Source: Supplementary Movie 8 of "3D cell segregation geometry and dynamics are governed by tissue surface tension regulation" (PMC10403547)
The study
The authors mix two cell types in suspension, film them in 3D culture, and test how perturbing actomyosin contractility affects aggregation and segregation. They use fish keratinocytes, human cell lines and zebrafish germ layer progenitors.

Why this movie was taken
It compares untreated and drug-treated mixtures of zebrafish ectoderm and mesoderm progenitors, dissociated from induced embryos at sphere stage and placed in non-adherent agarose microwells. Left: untreated (Ctrl). Right: with Y27632, an inhibitor of Rho kinase (ROCK), the main activator of non-muscle myosin 2 (100 µM according to the matching figure). Red: ectoderm; green: mesoderm. According to the methods, the labels are nuclear histone fusions (H2A-mCherry in ectoderm, H2B-EGFP in mesoderm). Each frame is a tilted 3D reconstruction from structured illumination optical sections about 10 µm apart, drawn inside a box outline. One frame per 10 min; printed clock 0.5 to 16.0 h. Scale bar 100 µm.

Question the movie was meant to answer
How do the two cell types become arranged over time, and does ROCK inhibition change the pace or the arrangement?

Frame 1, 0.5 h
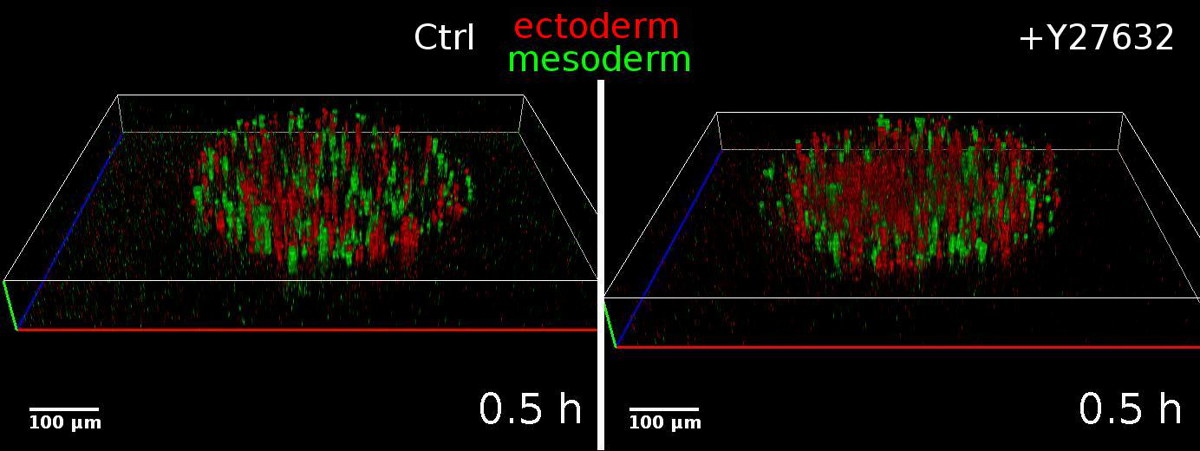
Ectoderm and mesoderm progenitors, taken apart before gastrulation movements would separate them, have settled together in non-adherent wells. With no substrate to grip, they can only hold and pull on one another. In such cells, cadherins link neighbours while the actomyosin cortex sets surface tension and so how far contacts spread. In earlier zebrafish work, ectoderm had the higher cortical tension and tended to end up enclosed by mesoderm or mesendoderm. ROCK activates myosin 2, so Y27632 should lower that tension, testing whether contractility drives compaction and sorting or whether adhesion differences and cell motility suffice.

At 0.5 h neither mixture has sorted. Both are broad, loose beds roughly 400 µm across, with H2A-mCherry ectoderm and H2B-EGFP mesoderm nuclei interspersed from centre to rim and both types exposed at the edge. Dark gaps and ragged margins in the control suggest little compaction, though unlabelled cytoplasm also leaves dark space. Small same-type patches in the control could be chance, undissociated clumps or very early adhesion. The treated bed already looks richer in ectoderm centrally, with mesoderm conspicuous along its rim; this may reflect loading, so it is a baseline to remember rather than a drug effect. The vertical streaking of nuclei comes from the coarse optical sections, not cell elongation.

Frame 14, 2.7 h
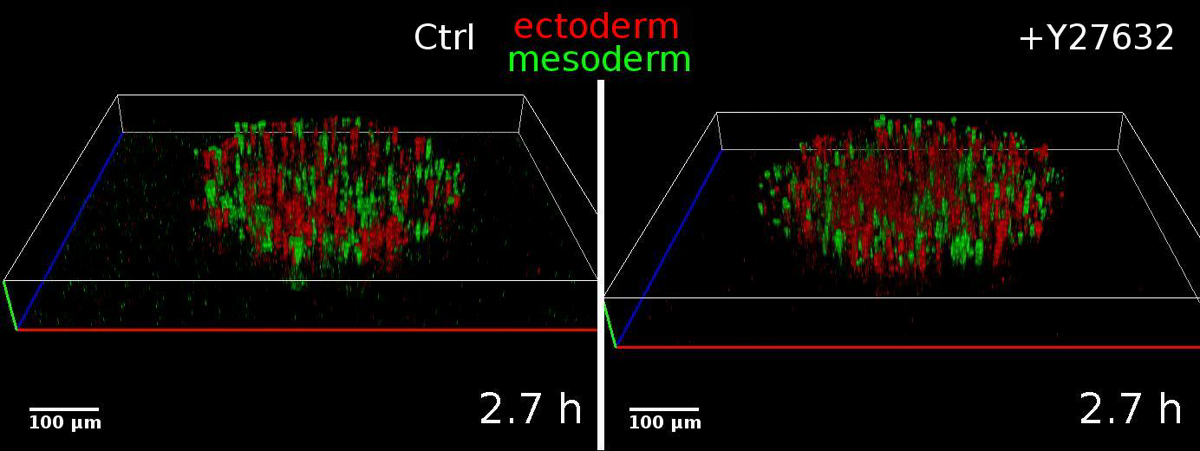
Control progenitors are starting to pull together and exchange neighbours locally, but neither mixture has sorted overall. Neighbouring H2A-mCherry ectoderm groups on the control's near side close up into a broader, more continuous patch, and some H2B-EGFP mesoderm nuclei bunch beside them. These patches persist, so short-range same-type adhesion is now more plausible than chance loading alone. Merging small clusters would need only short moves and contact growth. Both types still occupy the rim, so there is no enveloping layer yet.

The control bed narrows only slightly, by about 5% or less, consistent with cells beginning to draw inward by expanding contacts under cortical tension. The Y27632-treated bed keeps its breadth, with separate mesoderm nuclei still scattered along its edge and both types interspersed inside. Weaker myosin 2 pulling could explain that, but the difference is small and the starting mixtures differed. Its early ectoderm-rich centre has not become a clean core, which supports treating it as a loading feature.

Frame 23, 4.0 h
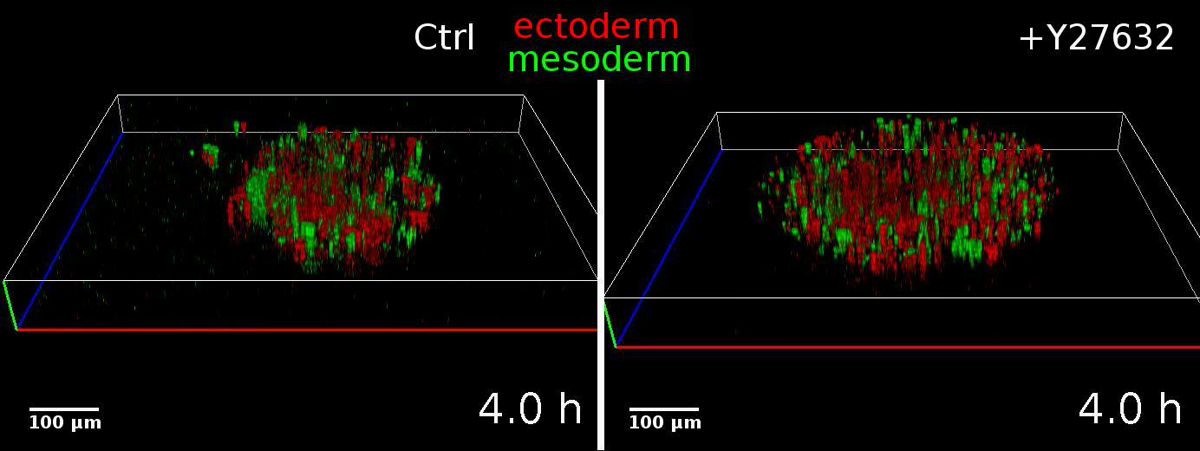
The control progenitors are now contracting as a connected tissue. Their bed narrows by about a fifth, from roughly 390 to 310 µm, with one flank drawing in before about 3.5 h and the opposite flank mostly after. This uneven retraction suggests that contacts now carry tension across the mass, probably through cadherin-linked actomyosin cortices. Two small clusters stay behind at the retreating margin, as if inward pull exceeded their adhesion to the bulk. Both contain ectoderm and mesoderm, so the break did not follow cell type.

Sorting does not yet advance with this contraction. H2B-EGFP mesoderm gathers into one dense flank patch and H2A-mCherry ectoderm looks more continuous inside, but taken over the whole mass the two types are no more separated than at 2.7 h, and mesoderm is not enriched at the rim. Crowding may therefore account for much of the apparent patchiness, and compaction is running ahead of sorting.

The Y27632 bed barely narrows (about 2%), and its mesoderm stays scattered. This strengthens the case that ROCK-driven contractility powers compaction; in mouse F9 aggregates the same inhibitor lowers tissue surface tension [PMC3563668]. One pair of wells with different starting mixtures cannot settle it.

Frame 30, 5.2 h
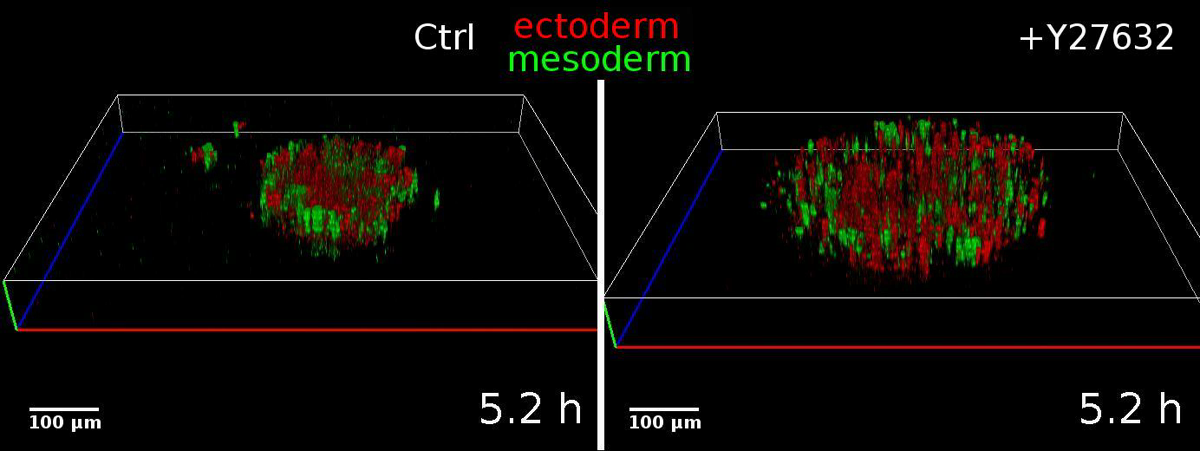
The control progenitors keep compacting and begin to sort radially. Their mass narrows by another quarter, from about 310 to 230 µm, fairly steadily and now from both flanks, and its outline smooths, as expected if cortical tension is acting like surface tension. The stranded clusters barely move while the mass retreats from them, so they no longer follow it, although unlabelled cytoplasm could still bridge the gap. A mesoderm cell or small group is also left at the opposite flank.

H2A-mCherry ectoderm becomes more continuous inside, while neighbouring H2B-EGFP mesoderm clusters on the near side merge after 5.0 h into one broad patch, and mesoderm lines slightly more of both flanks. This is a broken rim, since ectoderm still reaches the surface, and the two types remain well mixed overall. The dense flank patch noted at 4.0 h did not last; it thinned as the mass contracted, probably by rearrangement or turning.

Y27632-treated cells narrow by less than 5%, yet their ectoderm forms somewhat larger patches. Local same-type grouping may therefore need less ROCK activity than whole-tissue compaction, although the ectoderm-rich starting centre makes this tentative.

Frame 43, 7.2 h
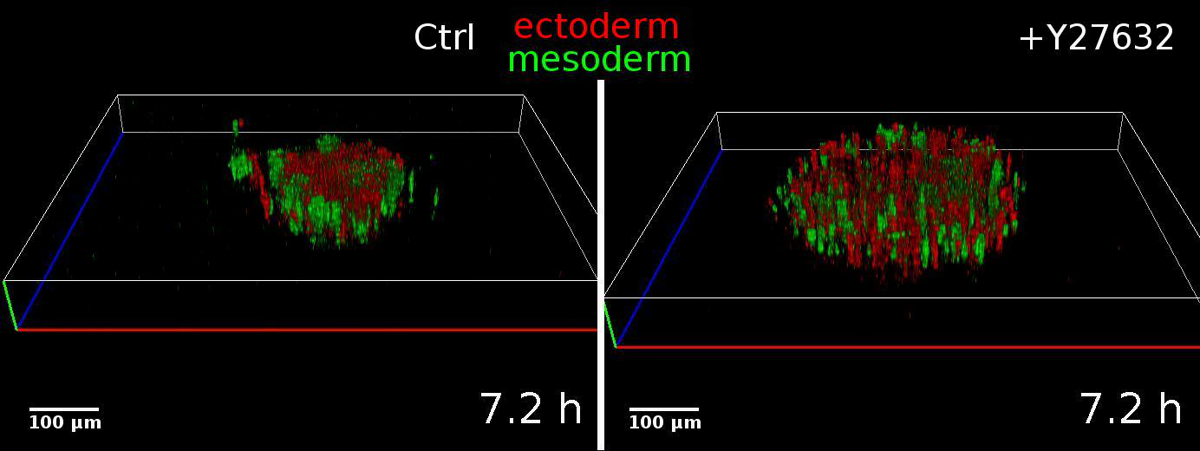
The control mass now contracts more slowly, from about 230 to 205 µm, while sorting gains pace, so rearrangement outlasts bulk shrinkage. H2A-mCherry ectoderm consolidates into a more continuous interior, and H2B-EGFP mesoderm thickens into broken arcs along both flanks and the near side. Ectoderm still reaches the surface, so envelopment is incomplete. This fits earlier tension-based sorting, although differential adhesion could give the same arrangement.

The larger stranded cluster closes most of its gap in a single step: it sits still until about 5.7 h, is some 50 µm nearer ten minutes later, and then stays beside the mass. The smaller cluster and the mass itself do not shift with it, so the whole well was not jolted. Such a sudden move, about 5 µm per minute, suggests a stretched, unlabelled tether or protrusion pulling it in, though a local current could also carry it. Its ectoderm comes to face the mass and its mesoderm lies outside, so it turned or rearranged on the way.

Y27632-treated cells narrow by about a tenth, mostly from one flank after 5.7 h, but remain interspersed. Compaction thus appears delayed rather than abolished, through residual myosin activity or adhesion.

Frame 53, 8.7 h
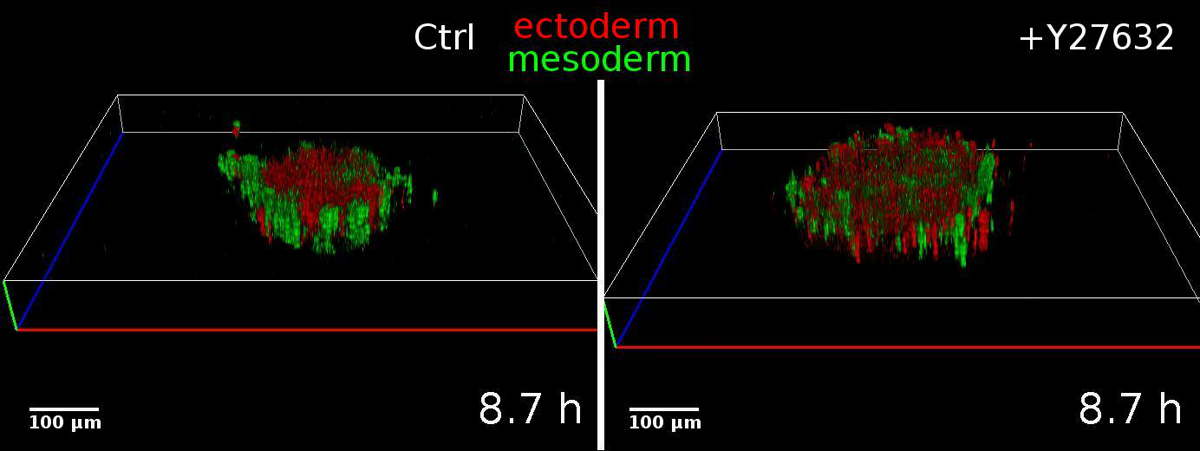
The control system makes its clearest step in sorting, largely by joining like regions. The larger stranded cluster fuses with the main mass between about 7.8 and 8.2 h, and its mesoderm becomes continuous with the flank's mesoderm. On the opposite flank, the nearer detached mesoderm touches the mass at 8.2 h, parts again, and by 8.7 h is linked by a narrow arm, so early contacts are reversible; the outermost piece stays apart. H2A-mCherry ectoderm now forms one broad domain, with H2B-EGFP mesoderm in a nearly continuous crescent along the near side and flanks. Ectoderm still appears exposed above and at the far edge, so this is partial envelopment. The fused cluster still projects outward, so surface tension has not yet rounded the junction.

Y27632-treated cells now compact clearly, from about 360 to 310 µm, a width the control reached near 4.0 h, leaving a few ectoderm cells behind. Mesoderm consolidates on that retreating flank, and ectoderm looks more continuous inside, though scattering in a thickening mass could dim deep mesoderm. Both types still share the rim, and the mixture is no more separated than at 7.2 h, suggesting slowed compaction and sorting, probably driven by residual contractility and adhesion.

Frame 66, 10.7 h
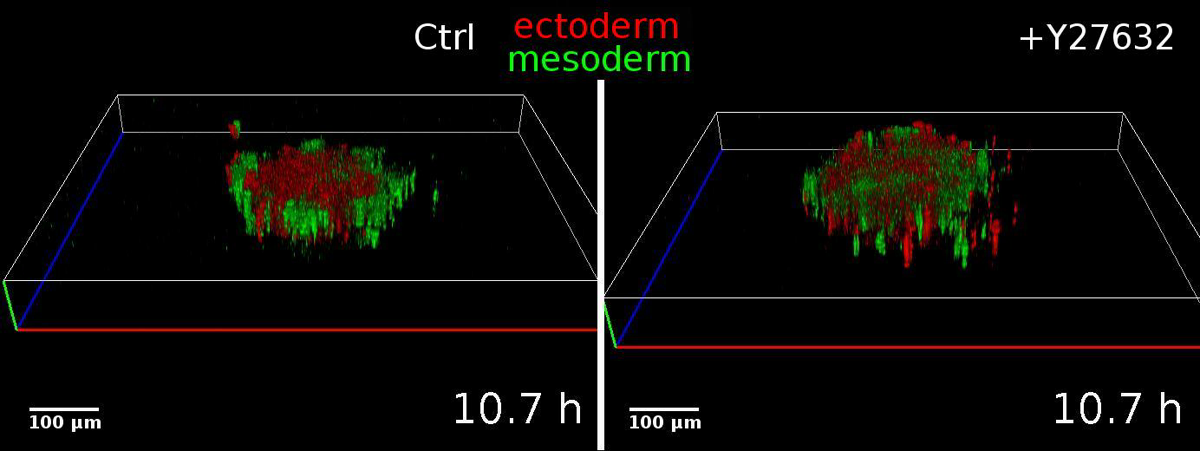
The control progenitors have largely stopped shrinking and are now reshaping by fusion. On one flank, the outlying H2B-EGFP mesoderm repeatedly links to and loosens from the mass as a narrow arm, then between about 9.5 and 10.0 h becomes part of a broad mesoderm wedge. The previously fused cluster on the opposite flank swings outward near 10 h and back in by 10.7 h; this back-and-forth fits a flexible hinge or turning better than steady rounding by surface tension. Its H2A-mCherry ectoderm sits mainly on the outer face, with mesoderm between it and the core, so the mesoderm bridge may keep like cells apart. Overall separation of the two types holds steady, and ectoderm shows intermittently on the near side, so envelopment has not simply advanced; turning of the mass could contribute.

Y27632-treated cells keep compacting gradually, from about 310 to 290 µm across. As the mass draws back, it leaves single cells and small groups of both ectoderm and mesoderm standing along its near side and one flank, in the positions the earlier margin occupied. Cohesion thus fails at the margin without regard to cell type, as expected if weakened cortical tension lets contacts break before cells are pulled in. Mesoderm becomes conspicuous in patches across the middle and near side, still intermixed with ectoderm, so sorting lags behind the control's layered arrangement.

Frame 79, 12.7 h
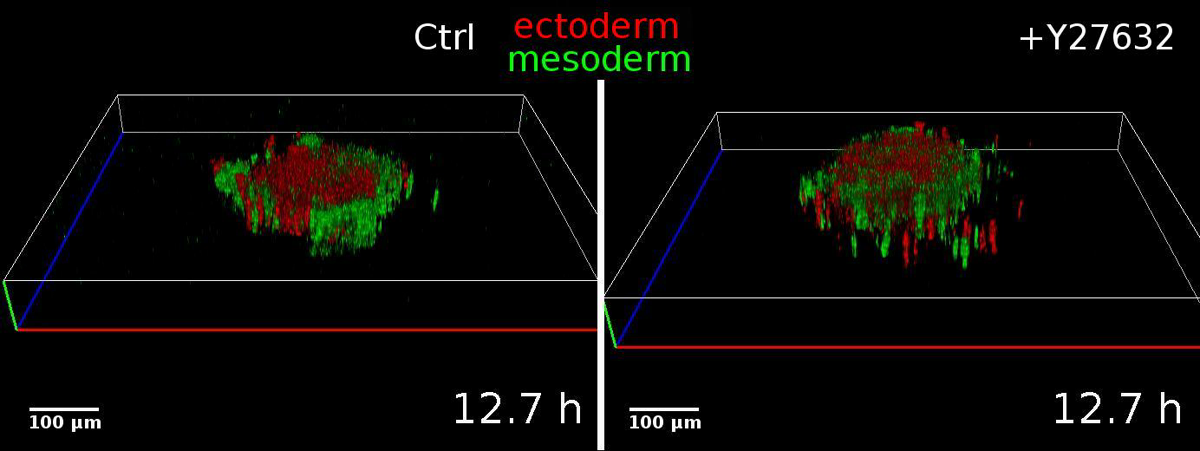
The control progenitors no longer shrink overall, and the degree of separation hardly changes; what changes is how like regions are joined. H2B-EGFP mesoderm gathers into a dense block on one flank by about 11.7 h, then merges with the central near-side patch, mostly by 12.7 h. As it gathers, H2A-mCherry ectoderm becomes exposed along the rest of the near side, so mesoderm is coarsening without further wrapping the core. Mesoderm cohesion with ectoderm-mesoderm interfacial tension could produce this, though turning of the mass may contribute. The fused side cluster projects outward again by some 20 µm.

The small stranded cluster, which has been swivelling in place, is still detached at 11.0 h and against the mass at 11.2 h, a move of about 40 µm in ten minutes, and it stays there. As with the larger cluster, the jump suggests pulling by an unlabelled tether or protrusion, though drift remains possible.

The Y27632-treated mass still draws in slightly, from about 290 to 265 µm, while the stranded cells of both types stay outside it. Ectoderm becomes more continuous on the upper surface and mesoderm more concentrated on the near side and one flank. Sorting therefore continues slowly despite ROCK inhibition, with both types still mixed at the rim.

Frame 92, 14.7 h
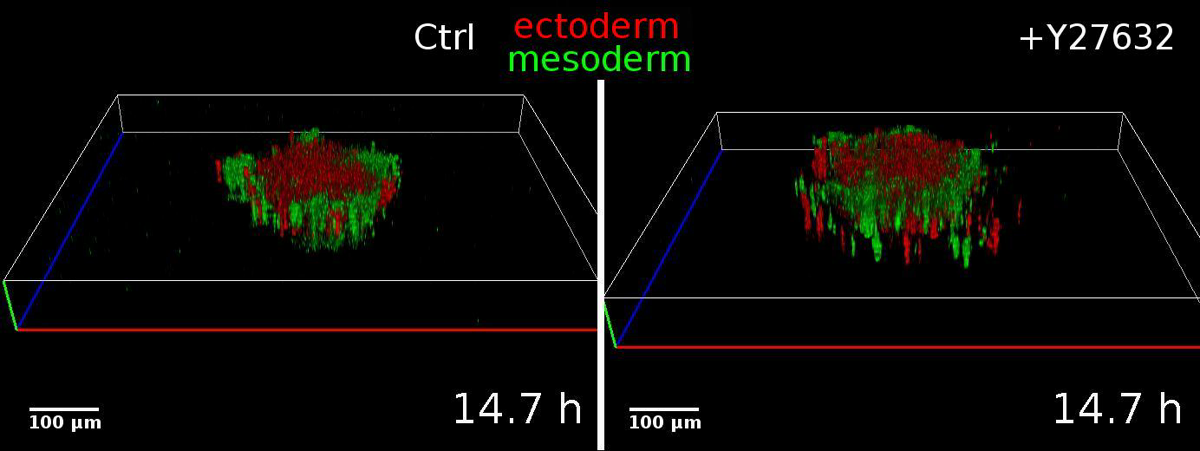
The control progenitors are now rearranging within a mass of nearly stable size. The dense H2B-EGFP mesoderm block loosens from about 13.3 h and becomes a broader near-side crescent, partly covering ectoderm exposed at 12.7 h. Mesoderm spreading over ectoderm would fit higher ectoderm tension, but some ectoderm shows through the crescent and, by 14.0 h, more appears on one flank. Turning of the mass is therefore a strong alternative, and wrapping remains partial. The fused side cluster keeps its outward-facing ectoderm cap, so like cells stay separated by mesoderm. The outermost stranded mesoderm shifts outward by only about 10 µm, appears as a row of rounded pieces at 14.2 h, then is gone by 14.3 h; its nuclei may have fragmented as the cells died, or the cells may have been carried away.

Y27632-treated cells sort further without compacting further. H2A-mCherry ectoderm forms a more distinct upper domain above a mesoderm-rich near side, and this is their clearest gain in separation so far, so like-with-like rearrangement does not need the mass to shrink at the same time. An ectoderm group appears at one far flank at about 13.8 h, followed by mesoderm there, and the mass begins to broaden. Peripheral cells of both types remain unincorporated, suggesting that weak contractility limits their recruitment more than local like-with-like grouping.

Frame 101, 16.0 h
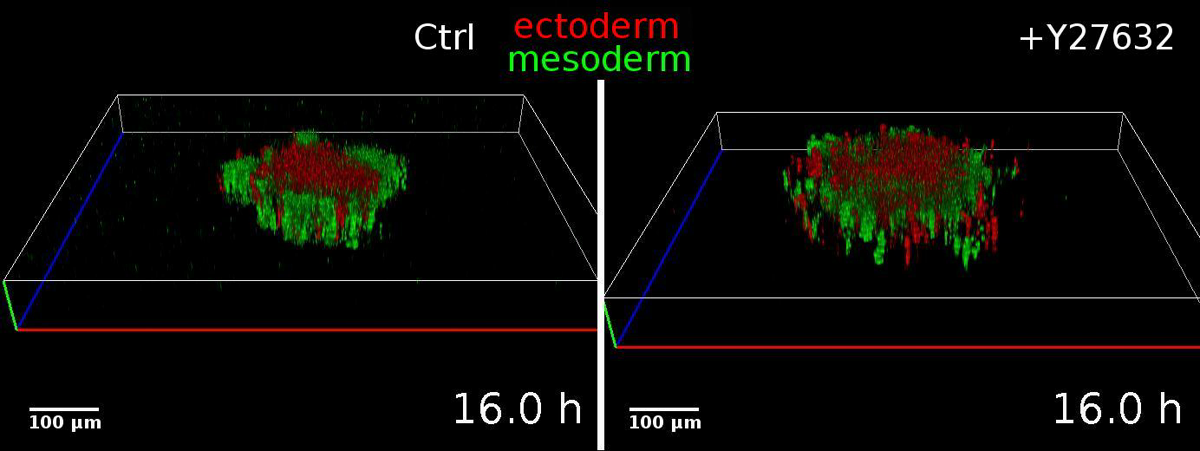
The control progenitors hold their size but finish closer to an enveloped arrangement. The H2A-mCherry ectoderm facing outward on one flank gives way to H2B-EGFP mesoderm, mostly after 15.2 h, and the mesoderm crescent becomes more continuous around both flanks and the near side. The fused cluster's ectoderm cap also largely disappears from its outer face. Mesoderm spreading or ectoderm moving inward fits higher ectoderm tension, though turning could also hide ectoderm. A few ectoderm patches still reach the surface, and the upper face stays exposed.

The Y27632-treated mass now broadens, from about 275 to 300 µm, mainly on the flank where new cells appeared, and loose cells of both types persist outside. Weak tension may let contacts spread or fail, or motile cells may move out; in frog ectoderm on fibronectin, ROCK inhibition triggers spreading and migration [PMC7815211]. The added cells may also have come from behind the mass, and growth or death is not reported here. An ectoderm core with mesoderm along the near side and flanks is recognisable, with ectoderm interrupting the rim. Across this pair, ROCK inhibition slows and weakens compaction and leaves sorting later and less complete, without abolishing like-with-like grouping or inverting the arrangement. Reduced myosin 2 activity is the likely cause, but Y27632 can affect other kinases at 100 µM and the starting mixtures differed.

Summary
Dissociated progenitors in non-adherent wells can only grip one another, so cadherin contacts and cortical actomyosin probably drive both compaction and sorting. At 0.5 h H2A-mCherry ectoderm and H2B-EGFP mesoderm are intermixed in beds about 400 µm across. The control compacts first: to about 310 µm by 4.0 h and 230 µm by 5.2 h, stranding mixed clusters, with little net sorting. Sorting then rises steeply from about 5 to 8.7 h while the mass shrinks only to about 205 µm: ectoderm becomes a broad inner domain and mesoderm a nearly continuous crescent. After that the degree of separation stays level, but fusion and rearrangement, or turning of the mass, keep shifting the pattern. At 16.0 h mesoderm borders most of an ectoderm core that remains exposed above.

Y27632-treated cells barely narrow by 4.0 h, reach about 310 µm at 8.7 h and about 265 µm by 12.7 h, leaving cells of both types behind, then broaden to about 300 µm by 16.0 h. Their sorting rises mainly from about 10.7 to 14.7 h and stays below the control's, with a mixed rim.

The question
The movie answers this partly. Control cells go from intermixed (0.5 h) to an ectoderm-rich interior with mesoderm around much of it (8.7 and 16.0 h). ROCK inhibition slows compaction in this pair: the treated mass matches the control's 4.0 h width only at 8.7 h. Sorting is also later and less complete at 12.7 and 16.0 h, but it runs the same way, with ectoderm inside and mesoderm along the sides. Whether the drug finally changes the degree of sorting or only delays it is unresolved. Untreated wells vary too: in a separate untreated ectoderm-mesoderm aggregate from the same study, size levels off only near 9 h, and mesoderm ends as separate polar caps. One pair, different starting mixtures, a single viewpoint and no myosin readout limit attribution to contractility.

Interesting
1. Sorting may follow compaction with a lag. At about 310 µm, control (4.0 h) and treated (8.7 h) cells are both still mixed, and in each the main rise in separation comes later, when most shrinkage is over. Contact growth might have to be established before cells can exchange neighbours productively. Confidence is low to moderate; segregation indices plotted against aggregate volume, with graded inhibitor and washout, would test it.

2. Both stranded control clusters return in sudden jumps, about 50 µm just after 5.7 h and about 40 µm between 11.0 and 11.2 h, after hours of holding still. A stretched tether or protrusion could retrieve them, although local flow is possible. The jumps are fairly certain, the mechanism is not. Membrane or actin labelling, faster imaging and laser cutting of any tether would discriminate.

3. The treated mass broadens again after about 14 h, with a loose margin. Weak contacts may fail under low tension, or cells may migrate, divide or die. The separate untreated aggregate also broadens somewhat and gains loose cells after about 13 h, so ageing of the culture may contribute and the drug need not be the cause. Confidence in the broadening is moderate, in any cause low; nuclear tracking with death and membrane markers, plus late washout, would help.

